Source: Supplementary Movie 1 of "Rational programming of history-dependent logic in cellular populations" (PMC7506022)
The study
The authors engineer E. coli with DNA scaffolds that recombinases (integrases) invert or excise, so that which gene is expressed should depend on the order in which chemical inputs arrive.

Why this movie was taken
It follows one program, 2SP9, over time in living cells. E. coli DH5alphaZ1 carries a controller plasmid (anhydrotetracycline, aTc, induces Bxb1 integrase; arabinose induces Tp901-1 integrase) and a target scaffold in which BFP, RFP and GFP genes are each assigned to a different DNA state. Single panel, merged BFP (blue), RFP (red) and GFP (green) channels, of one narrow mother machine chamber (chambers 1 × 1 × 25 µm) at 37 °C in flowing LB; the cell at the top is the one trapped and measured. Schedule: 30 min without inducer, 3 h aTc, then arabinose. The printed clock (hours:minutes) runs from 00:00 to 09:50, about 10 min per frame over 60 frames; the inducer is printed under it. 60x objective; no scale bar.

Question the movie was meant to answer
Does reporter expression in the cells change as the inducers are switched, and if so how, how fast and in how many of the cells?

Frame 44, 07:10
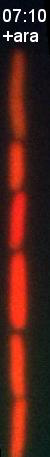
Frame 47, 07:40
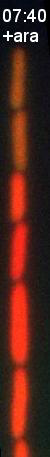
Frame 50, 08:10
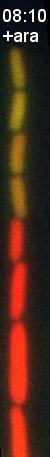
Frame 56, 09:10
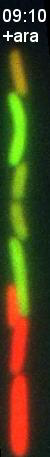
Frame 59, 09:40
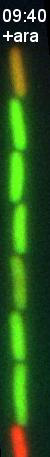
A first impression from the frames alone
A stalled RFP-rich cell appears to shrink abruptly in length and width while keeping its RFP. From about 07:10 to 08:00 this cell holds a constant length. Between 08:00 and 08:20 it becomes roughly a fifth shorter (by eye) and visibly narrower, then stays that size. The next RFP-rich cell outward keeps its length over the same frames, so a scale, focus or display change is unlikely. Walled bacteria do not normally shorten without dividing, and no second daughter appears. Loss of turgor or membrane damage without full lysis would shrink the envelope while RFP stays inside, so this cell may be dying rather than merely slow. The notes call it non-growing but not shrinking. If it is dead, its failure to become GFP-rich says nothing about Tp901-1. Tilting out of the focal plane, or compression by the growing cells behind it, could mimic part of this.

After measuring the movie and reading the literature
One stalled bacterium suddenly shortens and loses fluorescence
In one growth chamber, one bacterium that had stopped growing became about a fifth shorter within ten to twenty minutes and lost roughly a fifth to a quarter of its red fluorescence, as a cell might when its membrane leaks and it loses internal pressure, but no test of life or death was made.

First, the limits. Whether this cell died, and whether its membrane broke, cannot be tested in this movie: there is no phase image, dye or unsaturated RFP. The event is one cell of three measured, in one chamber, and one measurement cuts against a simple leak.

The shortening itself is real. Cell A lies just outward of the lineage turning green. From 06:50 to 08:00 its length is steady (51.6 ± 1.2 px), then it measures 47 and 41 px at 08:10 and 08:20, against frame-to-frame noise of 1.5 px. The second step may include some overlap with B; the first does not. The two RFP cells farther out do not shorten along their own axes. The cell is still 36-38 px at 09:30, after the stack has slid out, against 44-51 px before by the same method. Narrowing is only about 6-9% in the unsaturated channel, near noise.

The cell did not keep all its RFP. Its integrated red fell 24% in one frame while its outer neighbours changed 1-3%. Counting A with all cells it touches, red had risen every frame and then dropped by 32k, or 19% of A's signal, so the light was not simply reassigned. A whole-frame dimming of about 5% explains part. Against a one-way leak, the cell's core brightens again from 81 to 92k, near its earlier 97k, by 08:30. Overlap with a GFP cell contributes, but concentration of the remaining RFP is possible.

Sudden turgor loss with partial leakage remains the best reading, at about 65%; death about 50%. Tilt in a 1 µm channel could shorten the cell only 1-2%. Squeezing by siblings may have triggered the event, but the cell bore the same pushing for over an hour. No second daughter is seen.

The paper's text, Fig. 2, legends and peer review do not mention it. The image of Fig. S6 could not be opened. The authors measured only the top of each chamber.

The kind of event is known. E. coli permeabilised by LL-37 shorten as they lose GFP, and antibiotic-damaged cells lose turgor and contents without bursting. Only the setting is new: no deliberate killing agent, although kanamycin and chloramphenicol are in the medium, with plasmid loss an untested cause. If the cell is dead, its failure to turn green after 08:10 should not count against Tp901-1; before that it was still gaining red signal.

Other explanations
1. Turgor or water loss without protein leakage (plasmolysis, condensation), about 10%. For: core red recovers by frame 52. Against: group red fell 32k in frame 50, more than the 5% dimming would give A alone; no medium change; B and C unaffected.

2. Mechanical squeezing by growing siblings alone, about 10%; it may have triggered the event. For: A ends up wedged beside a GFP cell, and B dips 4 px then. Against: eight earlier frames of the same pushing without change; still 36-38 px in frame 58; squeezing loses no light.

3. Tilt or defocus, about 7%. For: frame 50 slightly dim; partial recovery of brightness. Against: tilt in a 1 µm deep channel shortens this cell only 1-2% (pixel scale inferred); edges stay sharp (36 vs 41); the shortening persists.

4. Division with a small overlooked or lysed daughter, about 5%. It could give both shortening and lost red. Against: no septum in frame 49, no fragment in frame 50 or 51, no red moved to neighbours.

5. Saturation or display artefact, about 3% for length: simulated clipping changes length by about 2 px, not 10.

CAUSE, untested: kanamycin and chloramphenicol are in the medium, so plasmid loss is possible; expression burden or pressing are others.

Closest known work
Nearest: PMC5509375 (opened in passages). E. coli under LL-37: loss of periplasmic GFP almost always coincides with moderate shortening, and cytoplasmic membrane permeabilisation with more. Same: arrested growth, then abrupt shortening with reporter loss. Differs: added peptide, periplasmic GFP, dye proof, many cells.

PMC8055701 (opened): kanamycin or ciprofloxacin cause membrane damage, turgor loss and outflow of contents. Differs: lethal dose, phase and dye imaging, plasmolysis.

PMC3869158 (opened): E. coli that leak GFP but stay phase dark after hypo-osmotic shock. Differs: imposed shock, channel mutants, seconds.

PMC10113371 (opened): membrane damage and death of starved E. coli in a mother machine by propidium iodide; no matching shrinkage in the passages read.

PMC5738893, PMC6338858, PMC8372035: opened; ampicillin in a mother machine, LL-37 shrinkage, lysis mechanics.

Left as new: only the setting, one cell in a recombinase-program strain with no deliberate killing agent.

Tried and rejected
Red thresholding at 60% of plateau ran into neighbours; replaced by 75% and gap-to-gap lengths. Watershed for B merged with cells below; B columns unused, and A's segments in frames 54-57 are unreliable. Red halo beside A fell 34.4 -> 29.2 but B's fell too (39.7 -> 36.8), so it is weak support. A fixed 60-row box on A (189 -> 159 -> 179 -> 195k) includes neighbours moving in and cannot give later content. My first draft put leakage at 75% and called the loss 'at least a quarter'; the group test lowers the safe minimum to about 19%, and the core recovery lowers the probability. Searches for spontaneous shrink-and-leak death in a mother machine gave no direct match.

